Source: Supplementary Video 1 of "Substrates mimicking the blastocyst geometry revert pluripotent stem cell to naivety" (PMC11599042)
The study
The authors grow pluripotent stem cells on laminin-coated polystyrene with randomly varied microscopic hollows, bumps and flat areas, and test whether surface curvature similar to that inside a mouse blastocyst affects the cells' pluripotent state (naive or primed).

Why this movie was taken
It follows the whole cell population early after seeding. The cells are mouse iPS cells (iPS-MEF-Ng-492B-4) carrying a NANOG reporter-GFP (green; NANOG is a pluripotency factor that the authors use as a marker of the naive state). Before seeding, the cells were adapted to a primed-like state in 1i medium. Dashed yellow lines are drawn on and outline BSCR+ areas, where the surface has blastocyst-scale curvature (15 to 62 per mm) in at least one direction; the rest is BSCR-. Single panel; live confocal imaging, shown as maximum projections of Z-stacks. One image about every 60 min, from 12 h to 25 h; no clock is printed. Scale bar 100 µm.

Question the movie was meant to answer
Do cells move during this period, how far, and do they cross the outlines of the BSCR+ areas?

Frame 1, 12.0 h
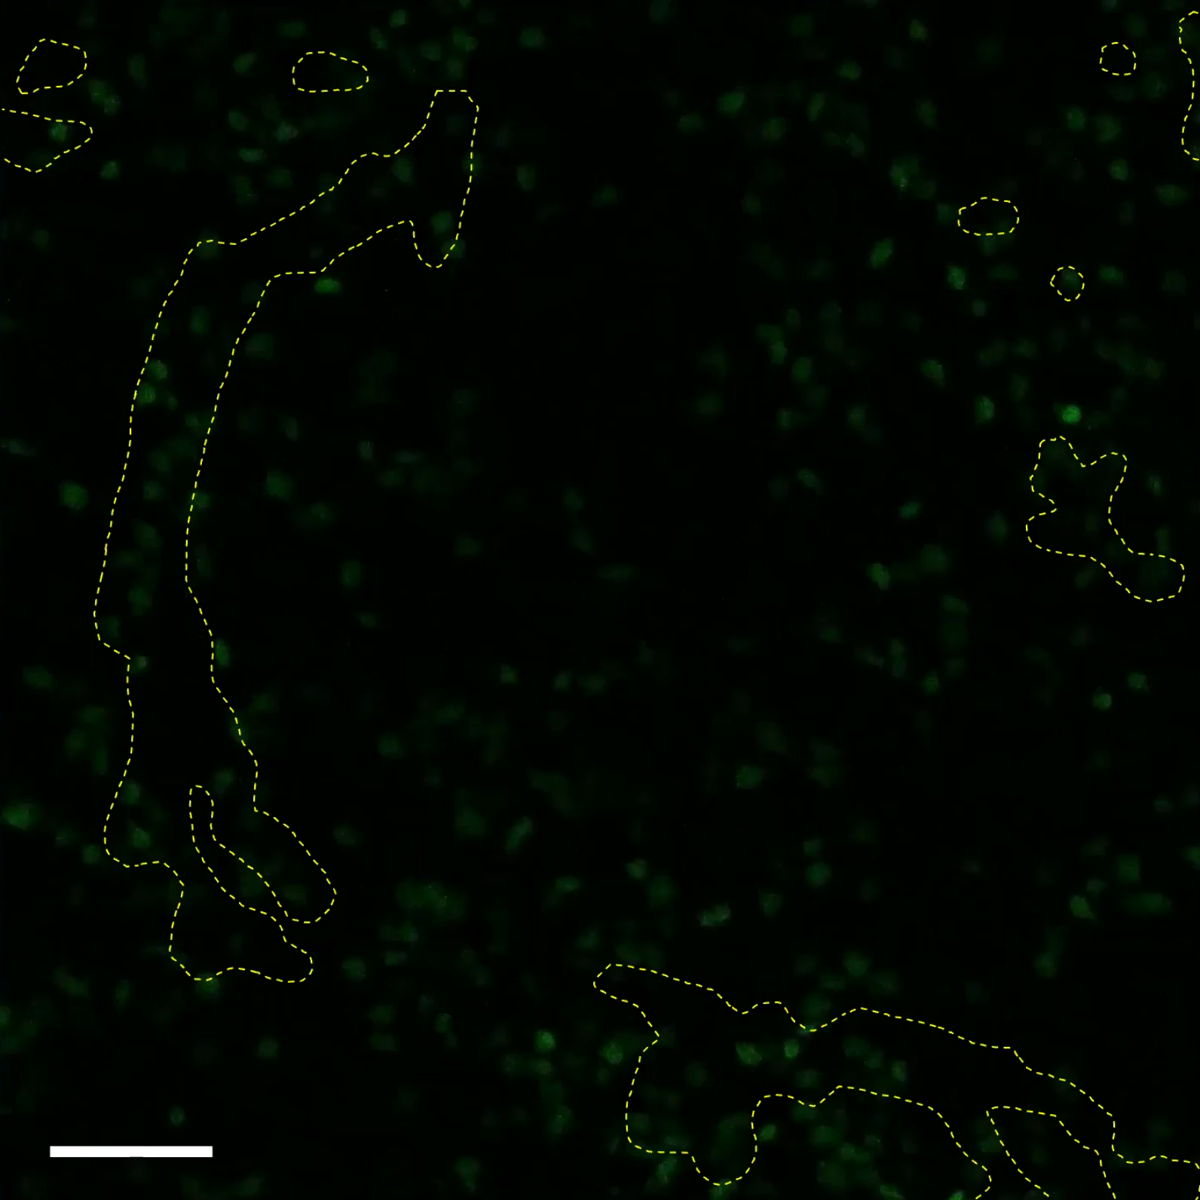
These are mouse iPS cells about half a day after seeding, held to the culture surface by laminin, which pluripotent cells generally grip through integrins such as α6β1, while E-cadherin lets neighbours cohere into colonies. Each visible cell reports activity of the NANOG reporter. NANOG belongs to the network that sustains naive pluripotency; in mouse cells it typically falls and varies between cells as they move toward a primed state. The experiment asks whether cells sense curvature like that inside a blastocyst, plausibly through adhesion and actomyosin tension. This movie tests a prerequisite: whether cells stay where they land or migrate between BSCR+ and BSCR- areas, since that decides how long any one cell experiences a given curvature.

At 12 h the population is dispersed, mostly as single cells or small loose groups roughly 10 to 15 µm across, with no large compact colonies. Reporter signal is weak in nearly all cells and only a few stand out, which fits the primed-like pre-adaptation. Cells lie both inside and outside the outlines but are somewhat denser inside: about 9 visible bodies per 10,000 µm² in BSCR+ areas, 5 in BSCR- areas overall and 6 within 50 µm of an outline. Settling into hollows, better attachment there, or slopes seen in projection could each produce this. Part of the gap comes from the sparse central region, which may hold fewer cells, or cells with too little reporter to see. A few cells are elongated, possibly spreading or moving, but one frame cannot show migration.

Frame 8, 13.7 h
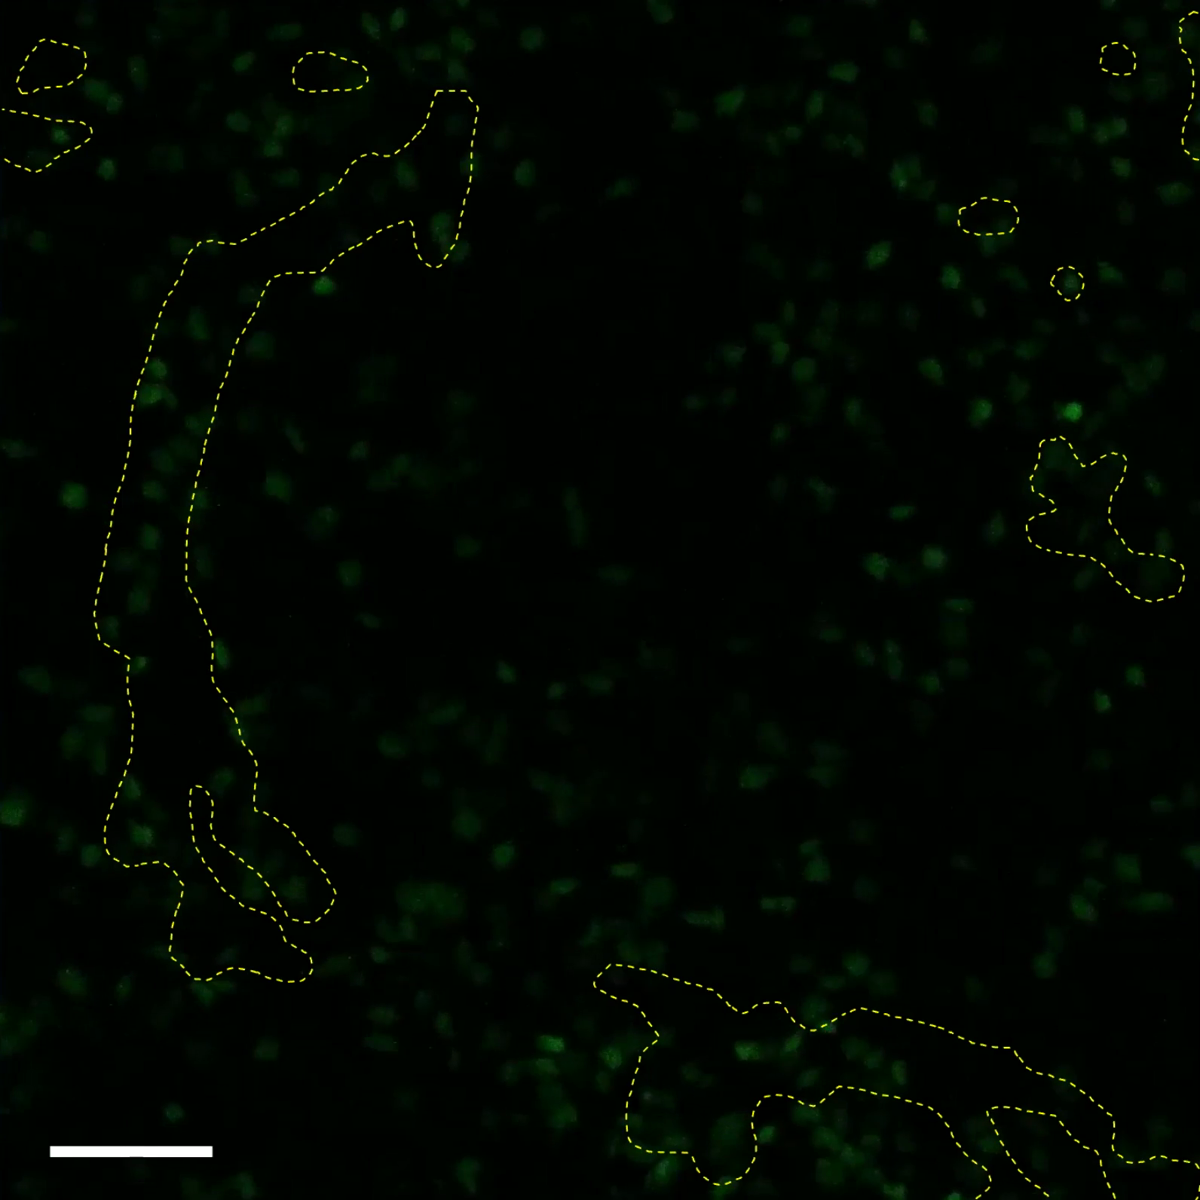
Most cells hold their places while their edges and shapes keep changing, as expected when adhesion to laminin anchors a cell but actin-driven protrusion and actomyosin contraction continue. The bright NANOG-reporter cell and most of its neighbours shift by less than half a cell width in about 1.7 h. The most mobile cells go further: one elongated cell in the lower-middle field moves about 17 µm, roughly one cell length, and becomes rounder, which suggests it advanced and then retracted its rear. An isolated elongated cell to the right of the long BSCR+ band's upper end moves about 10 µm.

Proliferation has probably begun. Near the top, a compact single cell gives way to two smaller bodies by 13.7 h. Two cells that straddled the outline at the upper part of the long band at 12.0 h each become two bodies, one of them centred about 6 to 8 µm outside and the other inside or on the line. Division across a border would place sisters on different curvature without migration, though overlapping cells pulling apart would look similar.

I see no cell travelling from well inside a BSCR+ area to well outside, or the reverse. The sparse centre does not fill in, so the population is jostling locally rather than streaming toward or away from curvature. Reporter signal stays weak overall, with no visible difference emerging between the two kinds of area.

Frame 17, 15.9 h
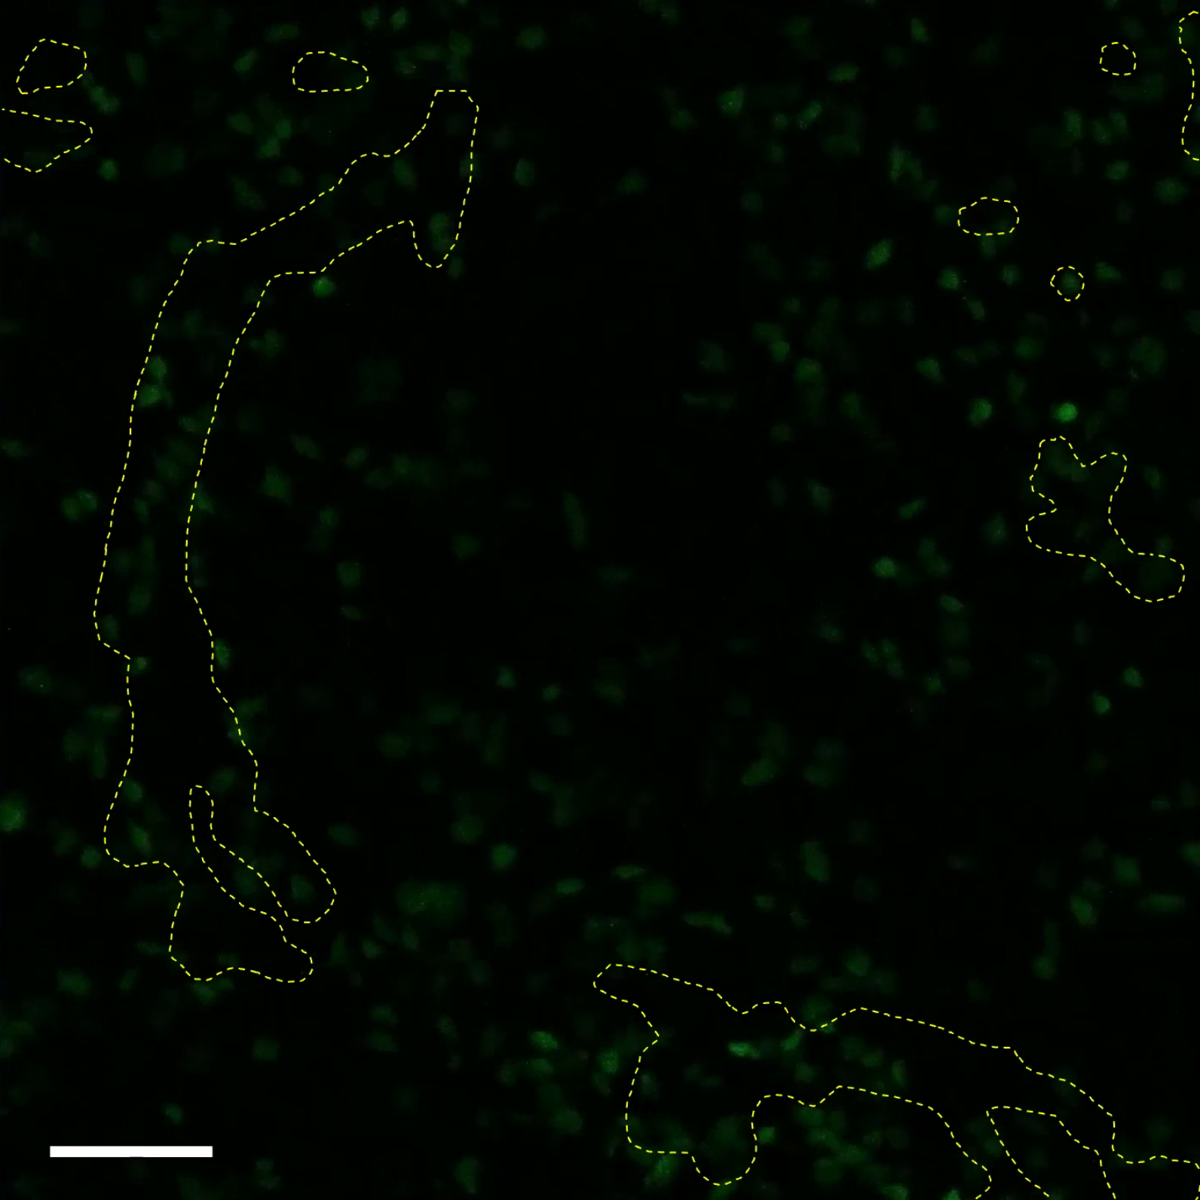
The cells now appear to be proliferating in place. In the BSCR- area beside the branched BSCR+ patch, a rounded, fairly bright cell is intact at 14.0 h, but by 14.9 h a close pair of smaller, dimmer cells occupies its position, and the pair is still there at 15.9 h. Division is the likeliest reading: rounding is typical before mitosis, and cytokinesis shares the NANOG-reporter GFP between daughters, so dimming need not mean lower NANOG activity. Hourly images miss mitosis itself, so separation of overlapping cells or fragmentation remains possible. A cell left of the long BSCR+ band similarly becomes a doublet, and so does one inside the band, whose two halves then draw apart, so division is not confined to one kind of area.

One cell is apparently lost. A bright cell in the BSCR+ patch near the upper left corner has shrunk by 13.7 h, leaves only a faint speck by 14.9 h and is gone by 15.9 h. Death with loss of its GFP, or detachment, explains so abrupt a disappearance better than a fall in NANOG activity.

Elsewhere, adhesion still outweighs migration: the brightest cell drifts only about 4 µm in 2.2 h, and the neighbour of the new pair rounds up while moving about 6 µm. At the upper lobe of the long band, the outer of the two bodies at the outline edges farther out and its whole body now lies in the BSCR- area, a border change over less than one cell length.

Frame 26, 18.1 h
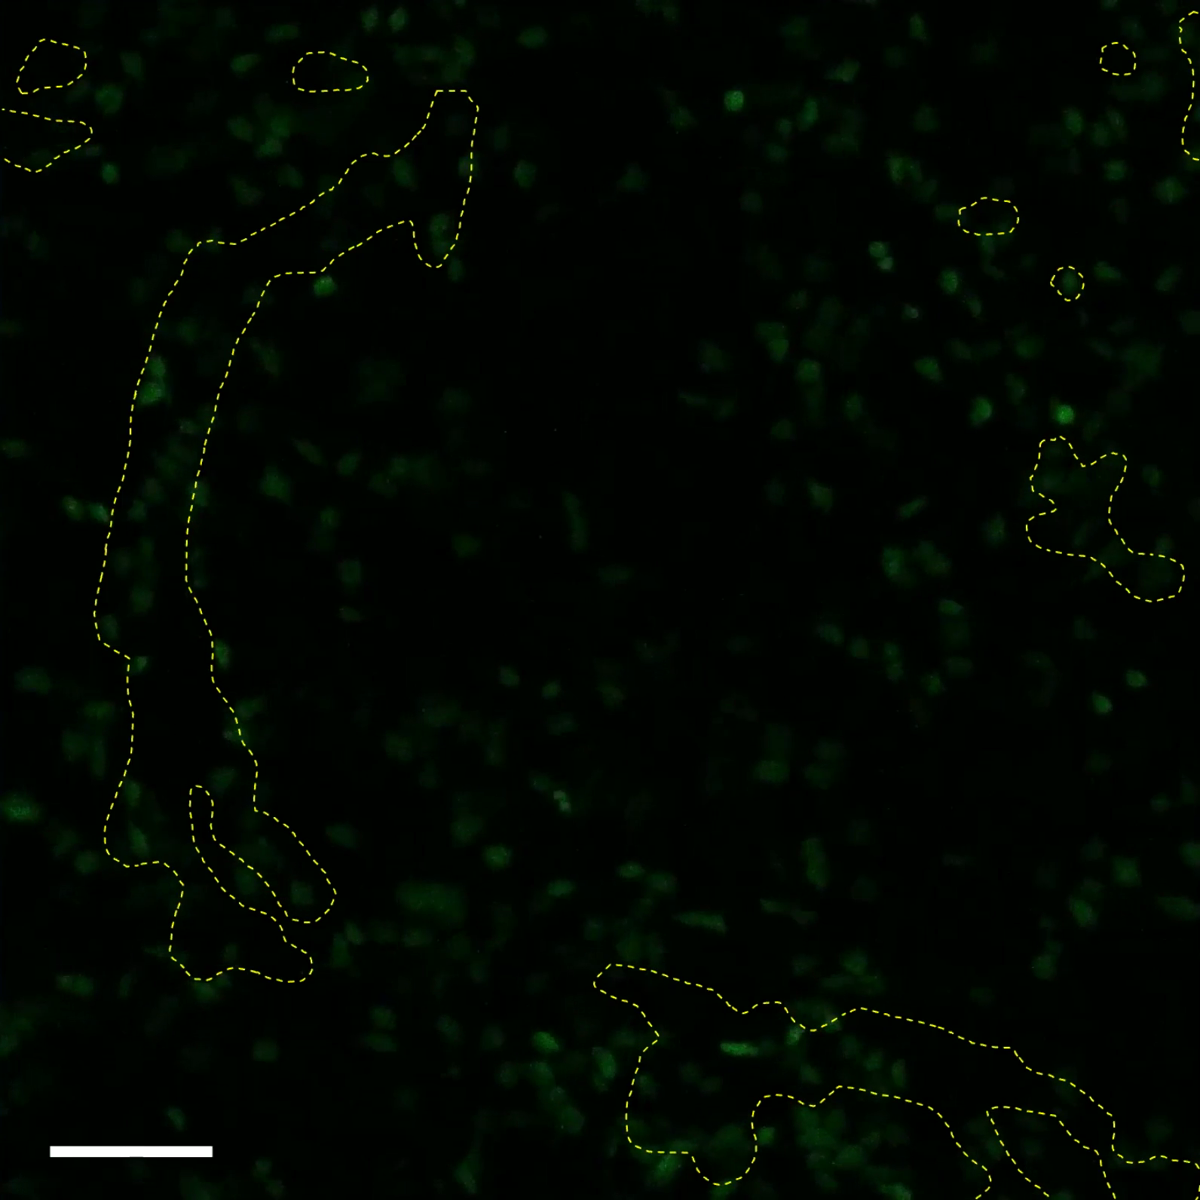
Sister cells may not always stay together: the doublet beside the long BSCR+ band separates, leaving its two members about 16 µm apart. The inner one moves up to the outline without clearly crossing it, showing that displacements of under one cell length can matter at a border. If they are daughters, renewed spreading on laminin after cytokinesis would explain this better than directed migration toward curvature. In mouse ES cells, sisters stay linked by cytoplasmic bridges for about 8 h in the naive state and for less time as they leave it (PMC7594744), so early separation would fit primed-like cells, though bridges are not visible here.

Proliferation probably continues. The bright cell left of the branched BSCR+ patch already shows two unequal compact bodies at 17.2 h, which become broader and dimmer by 18.1 h. Farther up, an elongated cell rounds by 17.2 h and is two small touching bodies by 18.1 h, the rounding-then-splitting order expected of mitosis. In the lower centre, by contrast, a dim, broad patch of cells condenses at 17.2 h into separate spots and by 18.1 h into a compact bright pair; new daughters are possible, but so is apoptotic fragmentation. Near the top, one cell becomes compact and nearly twice as bright at its peak, where rounding could concentrate its GFP without raised NANOG activity.

Most other cells remain in place, including the persistent bright cell above the branched patch.

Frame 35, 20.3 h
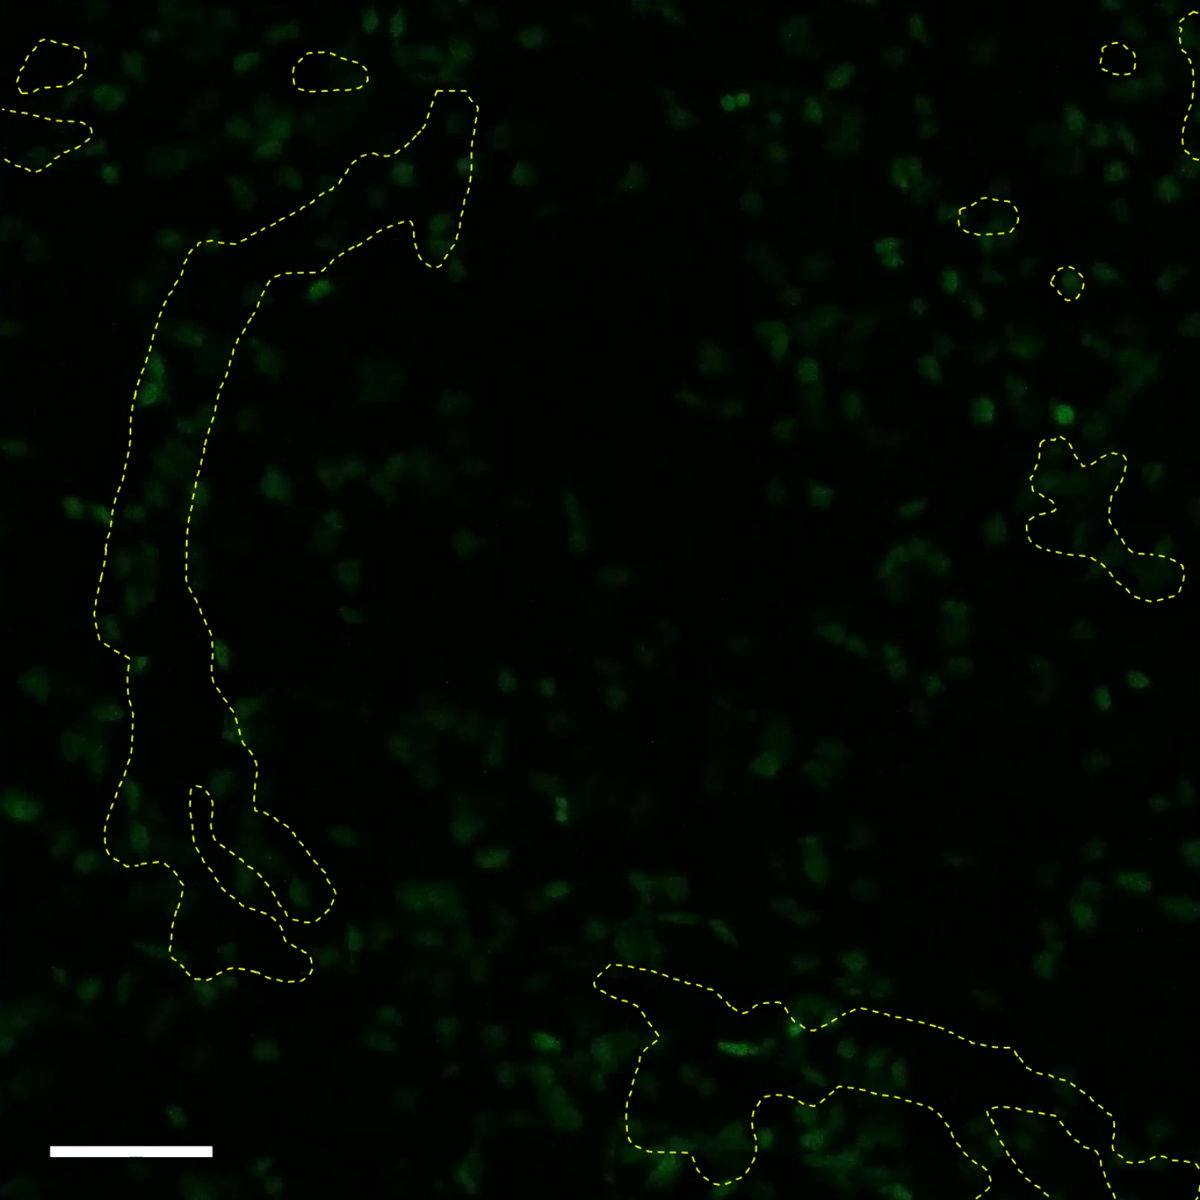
The cell near the top that had become compact and brighter now resolves into two small, touching bodies of similar brightness, having stayed single through 19.6 h. This strengthens the earlier reading of its brightening as mitotic rounding, which concentrates NANOG-reporter GFP without needing much higher NANOG activity. The pair remains at the mother's position. At the right, between the branched patch and the lower BSCR+ region, a squarish cell follows the same course: it contracts from about 14 to 10 µm and brightens by 19.4 h, then is longer, dimmer and two-lobed by 20.3 h, a probable division.

In the BSCR- area above the lower BSCR+ region, a bar-shaped cell lengthens from about 30 to 40 µm by 19.4 h, then separates into two bodies roughly 30 µm apart. Two overlapping cells pulling apart on laminin seems likelier than division, since no rounding is seen, though hourly images could miss it.

Other cells gather instead. Below and left of the branched patch, the bodies left by the two probable divisions there and a dim neighbour form a curved, continuous group, perhaps a partly clonal colony held by early E-cadherin cohesion. To the right of the long band, an elongated cell reaches and merges its outline with its neighbour, so here motility brings separate cells together. The compact pair in the lower centre reorients but neither spreads nor separates, leaving daughters or apoptotic fragments possible. Most cells stay put, without clear border crossings.

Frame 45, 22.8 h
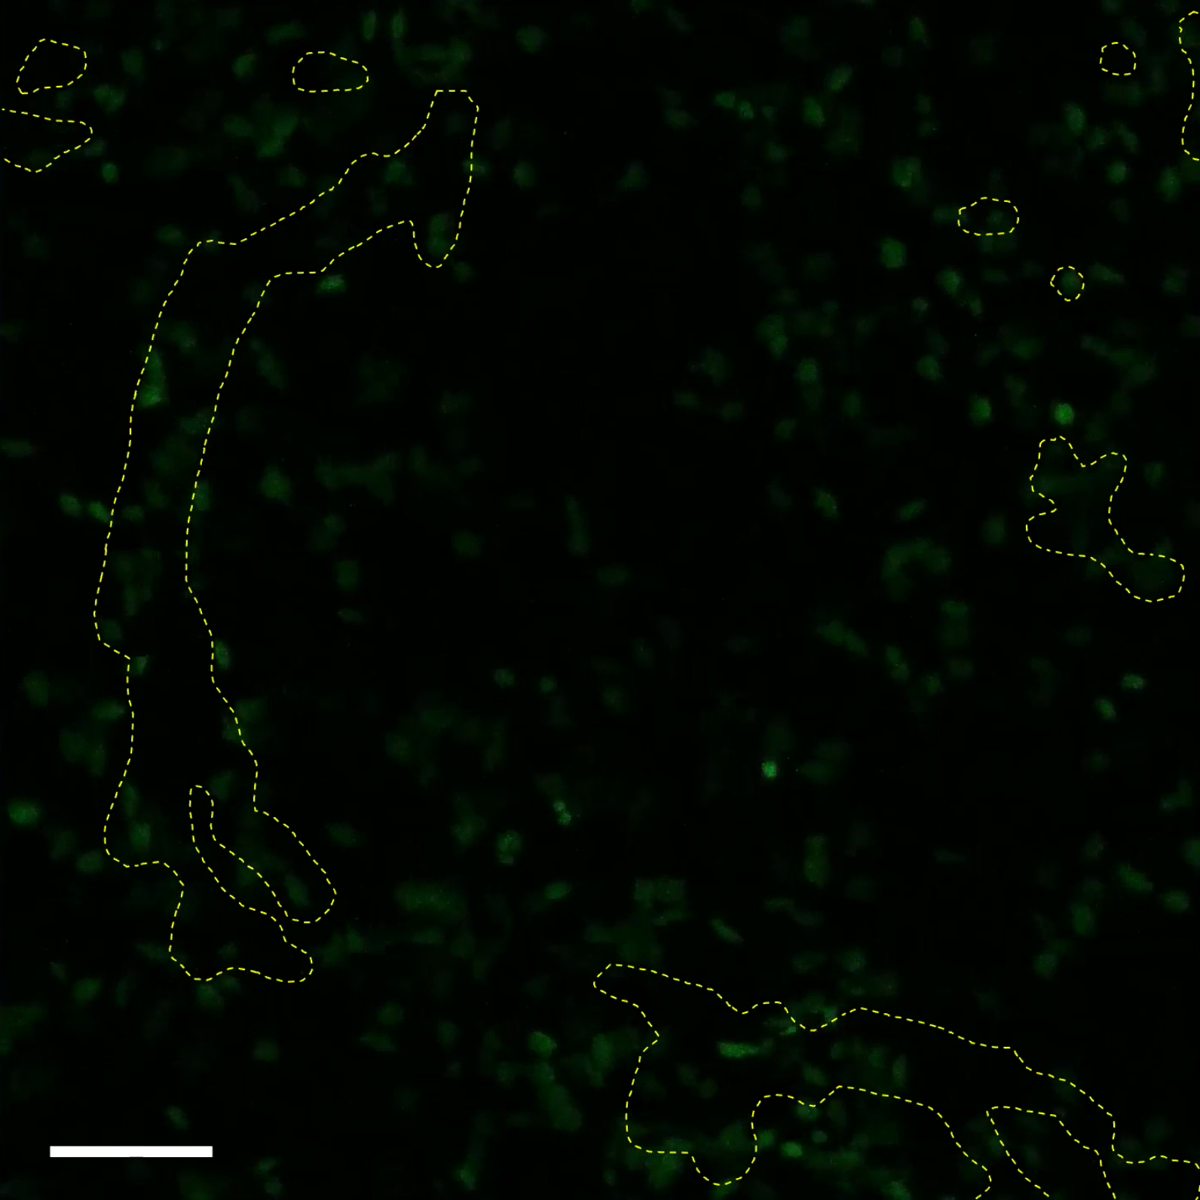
Cells go on rounding and probably dividing where they sit. In the lower centre, an oval cell becomes round and brighter by 21.6 h, then dimmer and bilobed by 22.8 h, displaced only about 13 µm from its 20.3 h position. Mitotic rounding followed by cytokinesis fits this sequence, though the two lobes are not clearly separate. The earlier pair near the top dims, as expected if daughters flatten on laminin and spread their NANOG-reporter GFP over a larger area. The upper-right doublet from 18.1 h closes into one rounded outline, so sisters can also stay tightly packed.

A dim, broad cell to the right of the lower-centre cells abruptly contracts to a bright body about 8 µm across between the 21.6 and 22.8 h images. Its total signal changes little, so existing GFP has been packed into a smaller body rather than new NANOG activity reported; mitotic rounding or apoptotic shrinkage would both do it. The older compact pair nearby still has not spread after more than four hours, which now favours dying fragments over healthy daughters.

To the right of the long band, two small groups fuse into one continuous cluster, further sign of cohesion. Border changes stay short: beside the long band one cell slides about 8 µm along the outline; at the notch in the upper edge of the lower BSCR+ region, a cell that sat on the line is now centred about 6 µm outside; and in the small oval area a dim cell at the rim moves several µm inward.

